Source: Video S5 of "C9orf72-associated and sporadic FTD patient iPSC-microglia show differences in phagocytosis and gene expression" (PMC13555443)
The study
The authors make microglia from induced pluripotent stem cells (iPSCs) of healthy donors and of patients with behavioral variant frontotemporal dementia, either sporadic or carrying the C9orf72 repeat expansion, and compare their pathology, cell function and gene expression.

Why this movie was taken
It is one of 16 phagocytosis-assay movies, covering different donor lines with or without 24 h serum starvation beforehand. This one is probably healthy control line Con_3 without prior starvation; the donor line and the condition cannot be confirmed from the frames. Cells in a 96-well plate were given zymosan particles carrying a pH-sensitive dye (pHrodo) in serum-free medium. Grey is brightfield; orange-red is the dye, which is brighter at acidic pH. Single panel, IncuCyte S3, 20x objective, one image every 30 min, printed clock from 0 h to 7 h. Scale bar 200 µm; field 0.53 x 0.40 mm.

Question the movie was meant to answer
Do the cells take up the particles, and how do the red signal and the cells' shape behave over time?

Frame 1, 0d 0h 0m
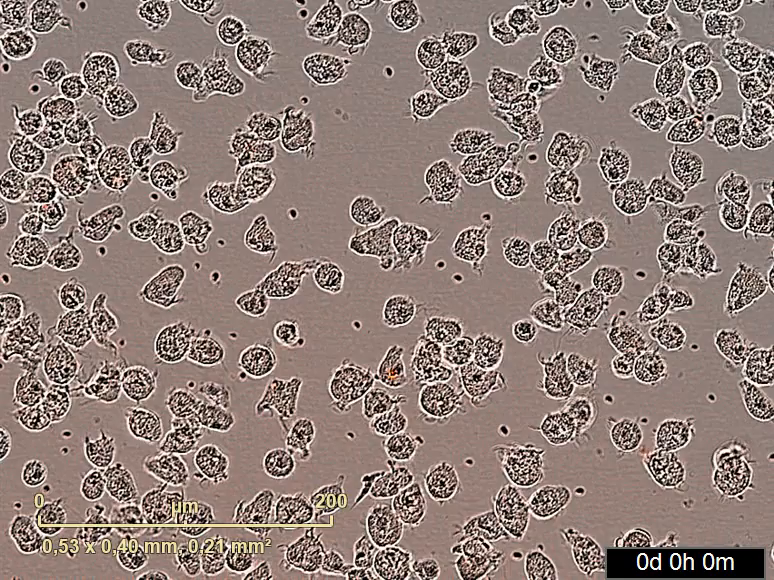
These iPSC-derived microglia are the brain's professional phagocytes, here offered zymosan, fragments of yeast cell wall rich in β-glucan. In macrophages and microglia generally, receptors such as Dectin-1 and TLR2 recognise this material, and Dectin-1 signalling drives actin to push a membrane cup around each particle. The sealed phagosome then fuses with endosomes and lysosomes while the V-ATPase pumps in protons. Because pHrodo is dim at neutral pH and brightens in acid, its signal reports delivery of the particle into an acidifying compartment rather than binding alone. The assay therefore probes capture, engulfment and acidification together.

At the first time point the cells have acidified almost no cargo: most carry no clear pHrodo signal, one cell has a distinct bright spot, and a few others show faint specks, perhaps very early uptake before imaging began or background fluorescence. Small dark, non-fluorescent bodies lie between the cells and against some of them, probably zymosan still at the medium's neutral pH. The microglia are mostly rounded, granular and about 15–30 µm across, singly or in clusters. Many extend short spikes or ruffled edges, and a few are wedge-shaped or elongated, suggesting active, loosely spread cells equipped to probe their surroundings, though one frame cannot show movement.

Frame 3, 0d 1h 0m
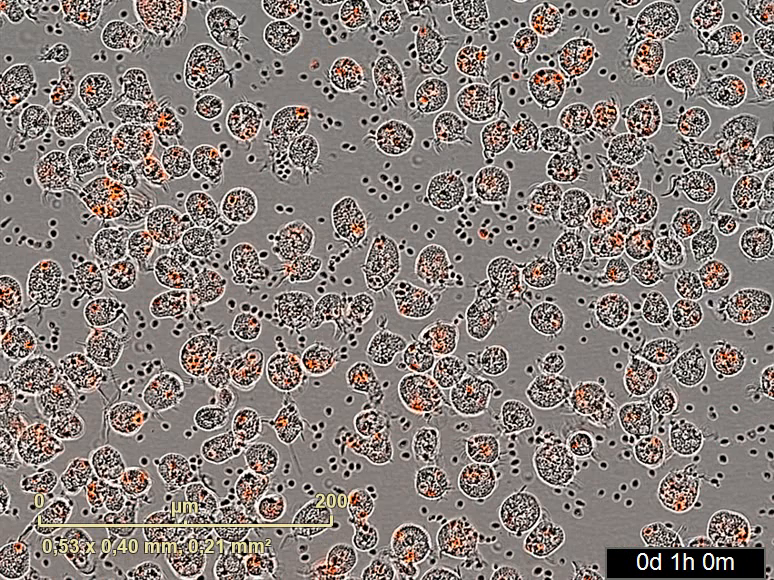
The microglia have begun engulfing zymosan and delivering it to acidic compartments. At 30 min scattered cells carry pHrodo spots, and by 1 h a majority do, from one patch to many. The spots are roughly particle-sized and inside cell outlines, some ring-like, as expected for phagosomes whose V-ATPase has lowered the pH. Nearly all free particles remain dark, so binding alone does not light the dye. Uneven loading probably reflects chance encounters as well as differences between cells.

Supply is also rising: the dark bodies multiply across the well floor, as sedimenting particles would, which strengthens their identification as zymosan. By 1 h they gather along spiky cell margins, probably held by receptors before engulfment.

The wedge-shaped cells largely rounded up by 30 min, including cells without signal, so cargo load alone cannot explain it; handling or medium change, or actin remodelling on particle contact, are possible. Some cells are oval or irregular again at 1 h.

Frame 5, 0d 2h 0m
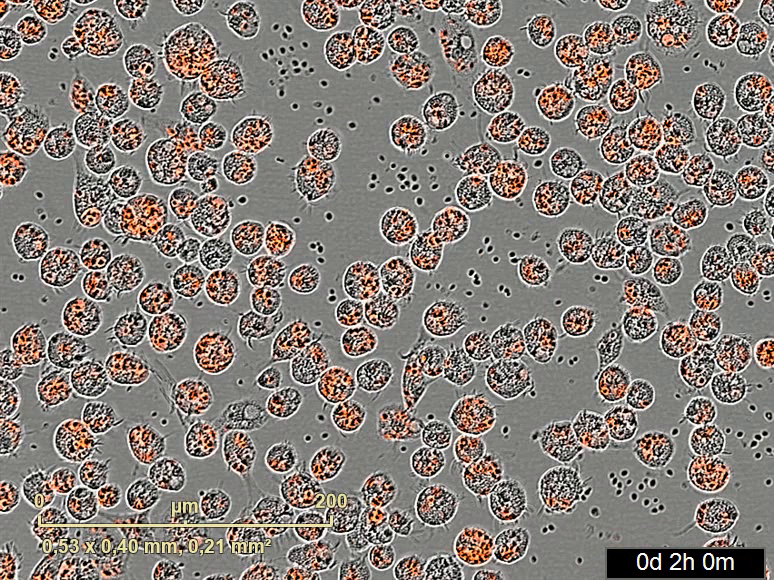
The microglia are now clearing the zymosan faster than it arrives. Between 1 h and 1 h 30 min roughly half of the free dark particles vanish from between the cells, including most of those crowded at the spiky margins, and the count falls further by 2 h. The remaining groups then lie mainly in cell-free gaps, so reach probably limits uptake there. Some particles could have drifted away, but the accompanying rise in pHrodo signal favours engulfment.

By 2 h more than nine in ten rounded cells carry signal, many with patches throughout the cell body, and total signal has more than tripled since 1 h. It keeps climbing as fast after the steepest particle loss as during it, as expected if phagosome maturation and V-ATPase acidification lag behind capture, although continuing uptake also contributes.

Most irregular cells have become rounder by 1 h 30 min, perhaps as membrane and actin are committed to engulfment. Rounding is not uniform: by 2 h a few cells are flattened or elongated, some with a pale oval that is probably the nucleus. Several of these have little signal, so shape and cargo load differ among cells.

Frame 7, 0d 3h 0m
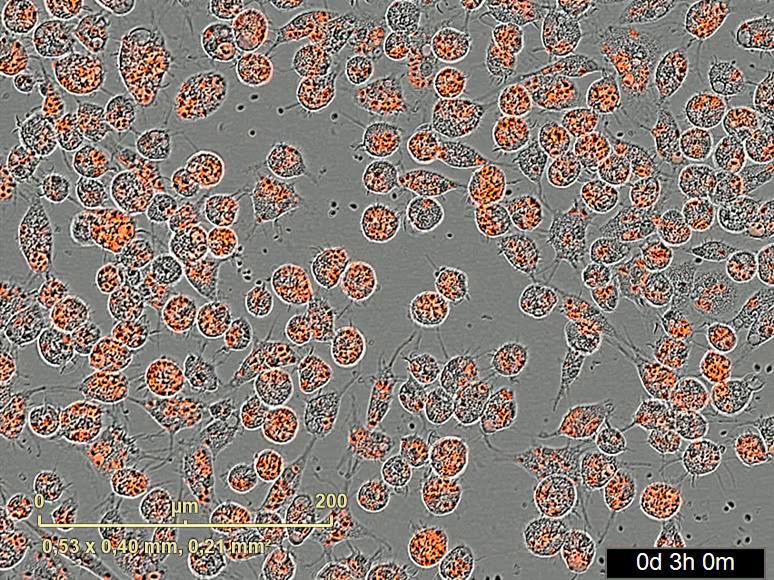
The microglia are running down the zymosan within reach, and many now shift from compact, rounded engulfing bodies to spread, exploring ones. At 2 h 30 min about half of the particles left at 2 h still lie free, mostly in the gaps, and by 3 h only scattered ones remain, so distance delayed their clearance by about an hour. Migrating cells or extended processes may have collected them, although no capture is resolved and some particles could have drifted away.

Respreading begins by 2 h 30 min and widens by 3 h: cells become polygonal or spindle-shaped and send out thin, sometimes branched processes, while many neighbours stay round. Heavily loaded cells spread too, so carrying cargo does not prevent it. Membrane and actin freed from phagocytic cups, plus renewed adhesion, probably contribute; recovery from handling remains possible.

pHrodo signal rises by about 70% over this hour, as large a gain as in the hour before although few free particles are left. Much of it therefore probably comes from acidification of cargo captured earlier. The signal stays in discrete patches, consistent with retention in phagolysosomes.

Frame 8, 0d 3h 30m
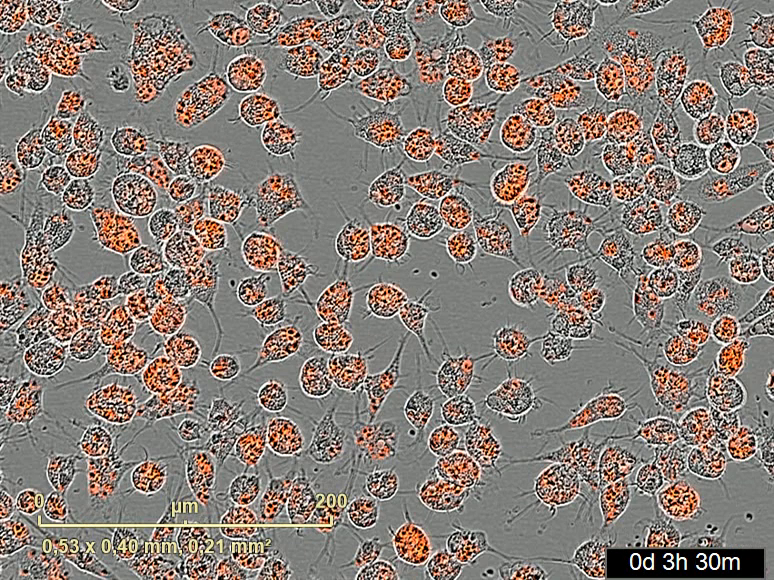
The microglia are mopping up the last reachable zymosan while more of them spread and probe the gaps. The dark particles still scattered through the central gaps at 3 h are now down to a few. Cells bordering that space have moved and reach thin processes into it. One of a pair had a dark particle at its rim at 3 h; now the particle is no longer visible there and the cell, if it is the same one, is tapered with several processes. Capture by contact is likely, though engulfment itself is not resolved.

A round, loaded cell at the gap's edge has flattened into a spiky skirt, leaving its pHrodo-positive cargo mainly in the centre. Thin, actin-rich margins probably exclude bulky phagosomes, and in macrophages dynein carries phagosomes about 3 µm wide, close to the size of these particles, persistently inward along microtubules [PMC5719076].

Overall pHrodo signal has stopped rising, consistent with retained acidic cargo and few new meals. Many heavily loaded cells stay round, so respreading remains uneven.

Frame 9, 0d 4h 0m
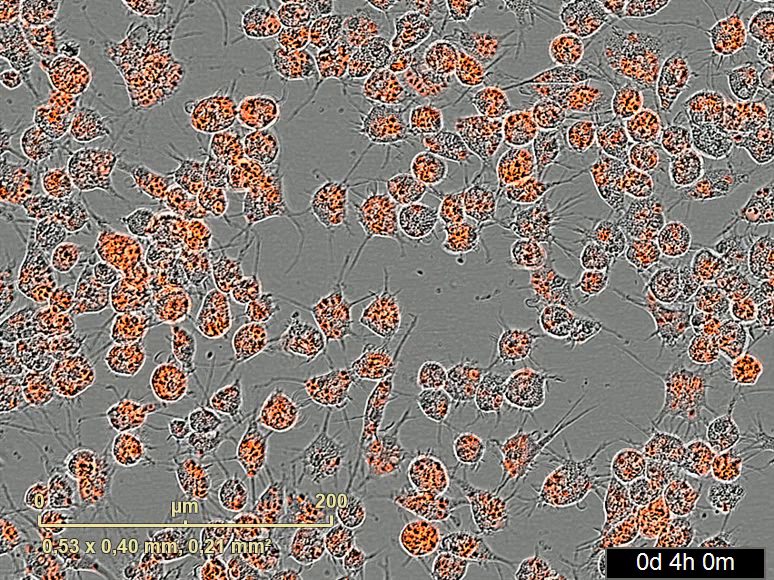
With zymosan now scarce, the microglia have moved from feeding mainly to migrating and regrouping. Several loaded cells shift by about a cell diameter in 30 min, so neighbours that stood apart are now packed into chains and clumps, while the spaces between groups widen. The long oval cell near the large flat cell has shortened and rounded while staying full of cargo. Chance contact followed by adhesion could explain the grouping; attraction to signals released by neighbours is also possible, and the movie cannot separate them.

More cells at group edges are angular, with long thin processes, some fanned out on one side. Some are probably exploratory, but others may be retraction fibres left by moving cells.

Only a few dark particles remain. pHrodo signal is broadly unchanged and still in discrete patches, even in shifted cells, so the acidic cargo is carried along with no obvious loss.

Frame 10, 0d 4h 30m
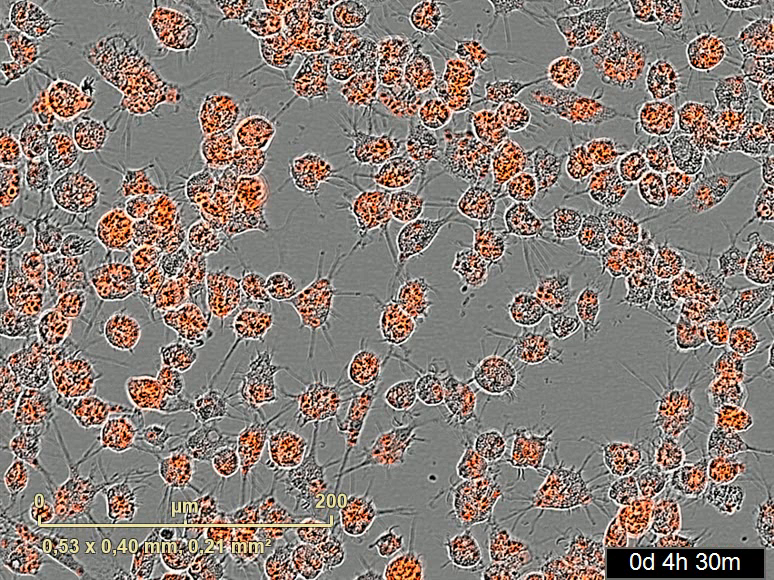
The microglia keep migrating, and several now look polarised, with cargo at one end and a thin, nearly cargo-free margin at the other. The large flat cell has drawn in its broad skirt and become elongated, its pHrodo-positive phagosomes gathered toward one end. In the left-hand group, one cell shows a ruffled, weakly labelled half beside a loaded half, and a heavily loaded neighbour extends a pale sheet. Actin-driven protrusion at one side, with bulky phagolysosomes held back in the cell body, would produce this, although travel direction is unproven.

Contacts are reversible: a chain on the left has broken up, leaving one loaded cell isolated, while cells elsewhere line up around a widening central-right gap. This weakens the idea of steady aggregation in my last note; with 30 min between images, some identities are uncertain.

pHrodo signal is broadly unchanged and only a few particles remain, so the cells move while retaining acidic cargo.

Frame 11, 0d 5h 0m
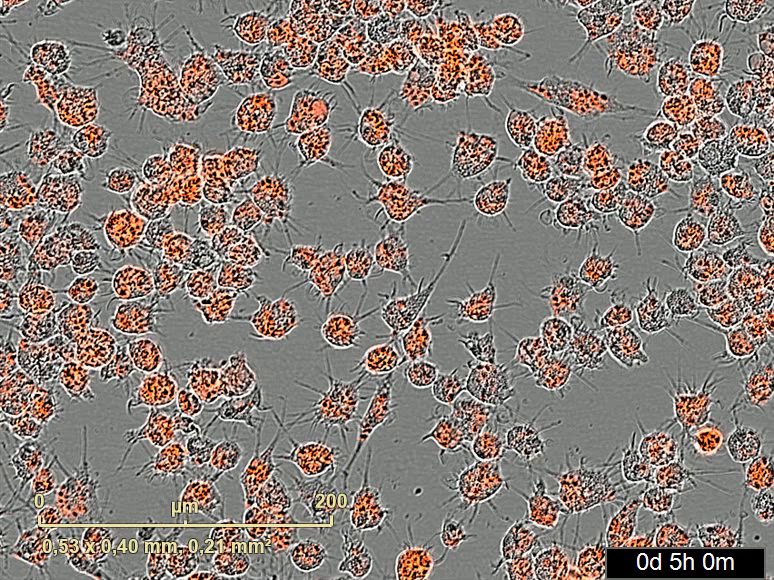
The microglia keep exchanging neighbours while retaining their acidic cargo. The column of loaded cells left of centre has broken up: some of its members probably now stand apart at the edge of the gap, while others lie in a loose group below. The line of cells around the central-right gap has also rearranged. Adhesion between cells therefore seems weak enough for motility to overcome, although several identities cannot be followed across 30 min.

Some cells are strongly polarised. A lightly loaded cell in the centre extends a thick, beaded process about 55 µm long, and the spindle-shaped cell at upper right keeps its long axis, with cargo in its body and tapered ends nearly free of it. Such processes may be leading protrusions or trailing tails.

pHrodo remains patchy and broadly unchanged. One cell contains a smooth, rounded signal, possibly fused phagolysosomes or out-of-focus cargo. Near the right-hand gap, a compact, round cell about 20 µm across is intensely labelled, with patchy cargo and a hazy bright rim that suggests it stands taller than its neighbours. It could be temporarily rounded or dying; this frame cannot tell.

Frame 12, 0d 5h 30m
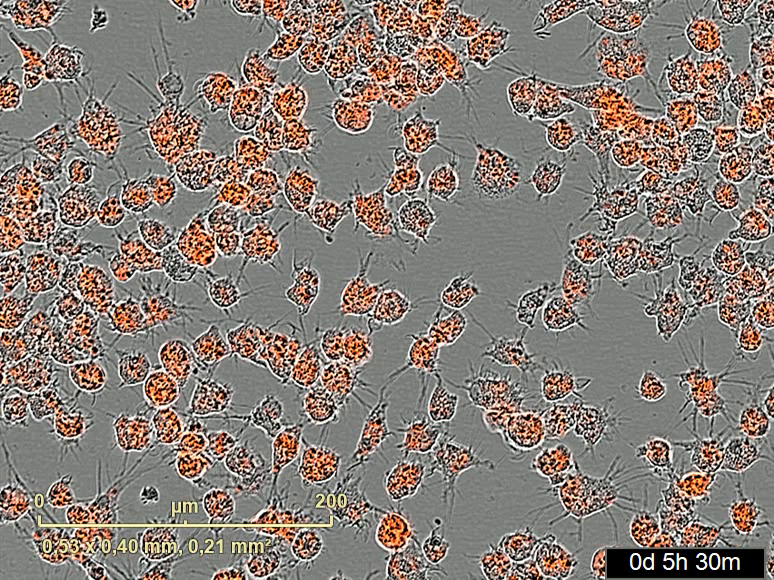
The microglia keep remodelling their contacts, and their long extensions prove short-lived. The compact group left of centre has loosened into smaller clumps and short chains, while cells below it now form a curved row, so contacts form and break within one 30-min interval. The central cell's roughly 55 µm beaded process is no longer visible. It probably retracted, as a protrusion or trailing tail could, although that cell cannot be followed with certainty.

The spindle-shaped cell at upper right has probably moved into the neighbouring cluster: a loaded, elongated cell now lies against it, with a tapered end pointing away. In the upper centre, a cell bordering the gap has instead spread with fine spikes all around, suggesting probing without a dominant front.

About 30 µm from the compact, intensely labelled cell's former position, a cell of similar size and brightness now sits against a clump. Its signal is still patchy and its outline has become angular, with pointed corners. If it is the same cell, it has moved and begun to spread again, which favours temporary rounding over death or engulfment by a neighbour. Overall pHrodo signal is little changed, so acidic cargo is still retained.

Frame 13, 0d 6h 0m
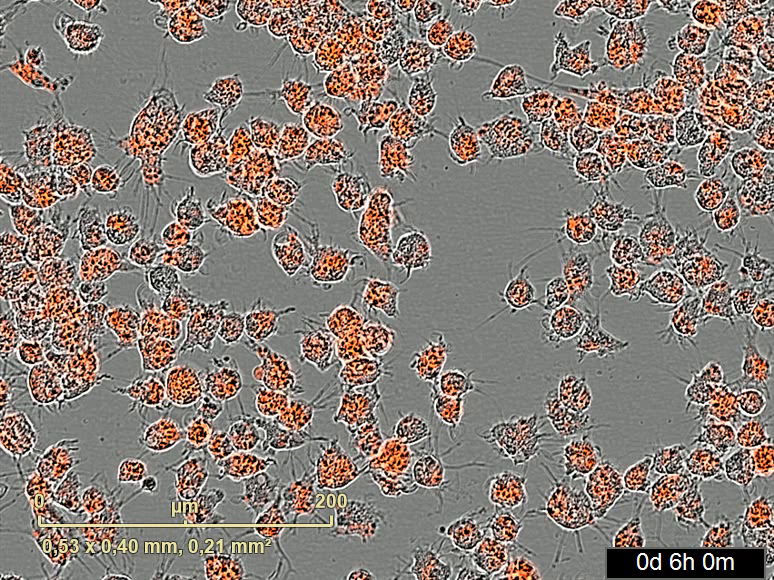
The microglia are still crawling with their cargo aboard, and one has become strongly polarised. The large, heavily loaded cell at upper left, spiky all around at 5 h 30 min, has elongated. It has a broad, thin-edged end and, opposite, a narrow, cargo-containing extension from which straight, nearly parallel fibres run. The broad end could be an actin-driven front, with the fibres left behind at old adhesions; equally, the narrow extension could be anchoring ahead of the cell body. The body has hardly shifted since 5 h 30 min, so which end leads is not known. pHrodo-positive patches in the extension show that narrow regions do not always exclude phagosomes.

The spiky cell bordering the upper gap has probably moved about 25 µm to join a row of neighbours, losing many spikes, so its all-round probing was brief. The curved row below centre has given way to a vertical column, and the central-right gap has widened.

The compact, intensely labelled cell can no longer be identified. Overall pHrodo signal is only slightly higher, consistent with acidic cargo being retained and little new uptake.

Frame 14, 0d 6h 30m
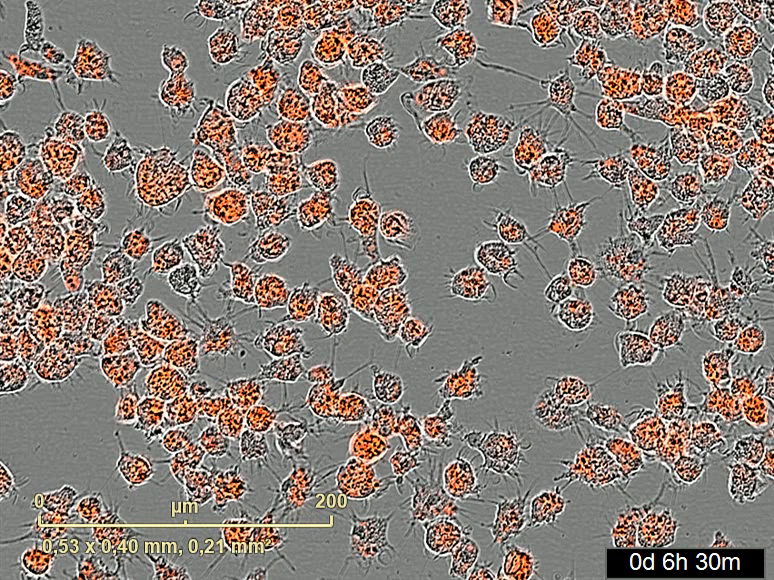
The microglia keep crawling and swapping partners, and the most polarised one has given up its elongated shape. The large loaded cell at upper left, if it is the same one, has become compact and rounded about 30 µm away, on the side where its narrow extension and parallel fibres pointed. The extension was then the leading or anchored end, and contraction of the cell body toward it could explain both the shift and the rounding.

Loaded cells now form a chain across previously open space left of centre, and others have entered the central-right gap, so gaps are temporary too. Below the chain, a cell has spread into a star with pHrodo-positive cargo in its centre. At upper right, a small-bodied cell stands at the hub of several thin processes, probably for anchorage or probing. One strand roughly 50 µm long joins it to a loaded neighbour and could belong to either cell.

pHrodo signal remains patchy and broadly unchanged: shape changes rapidly while acidic cargo is retained.

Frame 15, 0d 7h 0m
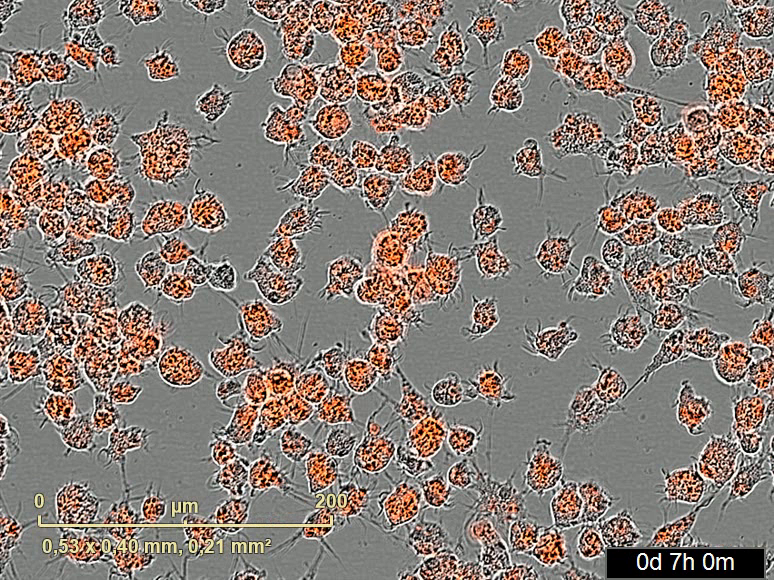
The microglia end the movie still motile and still holding their acidic cargo. The chain left of centre has dispersed, and loaded cells now form a tight clump near the centre and another below it. Hazy pHrodo halos around some central cells suggest that they partly overlie one another, so local brightness there need not mean new uptake. The star-shaped cell cannot be identified, nor can the small-bodied cell with long processes at upper right.

The large cell at upper left, if it is the same one, has shifted about 15 µm and respread with spikes all around, so its rounding was reversible. At lower right, a cell extends a tapered process roughly 35 µm long toward a neighbouring pair.

Overall, pHrodo signal rose steeply for 3 h, paused, then crept up by only about 10–20% by 7 h while shapes kept changing. The late creep may come from further acidification, or from cells becoming more compact or overlapping. Particle depletion probably limited uptake, though cell saturation may contribute. Lasting signal shows acidic retention, not digestion. A few cells remain almost unlabelled, so loading stayed uneven.

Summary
The iPSC-derived microglia capture zymosan, enclose it in phagosomes and acidify them, which brightens pHrodo. In phagocytes generally, Dectin-1 and TLR2 recognise zymosan, actin builds the engulfing cup and the V-ATPase acidifies the phagosome; none of these is labelled here. At 0 h almost no cell carries clear signal; about a third of rounded cells do by 30 min, just over half by 1 h and more than nine in ten by 2 h. Dark particles settle and gather at cell margins by 1 h, roughly half vanish by 1 h 30 min, and few remain after 3 h 30 min. pHrodo signal rises steeply to 3 h, pauses, then gains only about 10–20% by 7 h. Many cells round up early, then some respread from 2 h 30 min. By 4 h 30 min most bear fine spikes, and loaded cells move, form and break contacts, and lengthen or contract while keeping patchy acidic cargo. Particle depletion probably limits uptake, although saturation may contribute.

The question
The movie answers this clearly for uptake and signal, and partly for shape. Uptake is shown by particle-sized pHrodo spots inside cells while free particles stay dark (0 h to 1 h), by particle loss from 1 h to 3 h, and by cargo moving with cells afterwards. The signal climbs almost steadily until 3 h, about an hour and a half beyond the steepest particle loss, then stays nearly level to 7 h. Many cells go from irregular to round, then to spiky, polarised or spread, unevenly. What causes the shape changes is unresolved without a zymosan-free control. Digestion, donor effects and serum starvation cannot be judged from this movie alone.

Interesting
1. Many smooth, round cells at 3 h give way to spiky, regrouping ones by 4 h 30 min. Depletion of prey may release actin and membrane for exploration, or the cells may be adapting to serum-free medium. In one companion movie of the study, many free particles persist to 7 h and long spikes stay sparse; in another, spiky cells appear at 4 h with particles still around. This fits a link to depletion only loosely, because line and condition are unknown. Re-feed zymosan at 4 h, include particle-free wells and label F-actin.

2. The signal levels off as free particles run out, which suggests depletion. Yet in the companion movie where particles remain plentiful, the signal also levels off, by about 2 h and at a lower value, so a limit inside the cells can produce a plateau too. I am confident of both plateaus, not of their causes. Add a second dose after 3 h and combine pHrodo with a pH-insensitive particle dye to separate uptake from acidification. A few cells remain almost unlabelled at 7 h; the same test would show whether they failed to eat or to acidify.

3. Several spread or polarised cells keep cargo away from thin margins (3 h 30 min, 4 h 30 min), but a narrow extension held cargo at 6 h. Inward dynein transport, strong for 3 µm phagosomes in macrophages [PMC5719076], or simple exclusion by thickness are possible; confidence is moderate. Image microtubules and phagosomes every few seconds, with and without dynein inhibition.

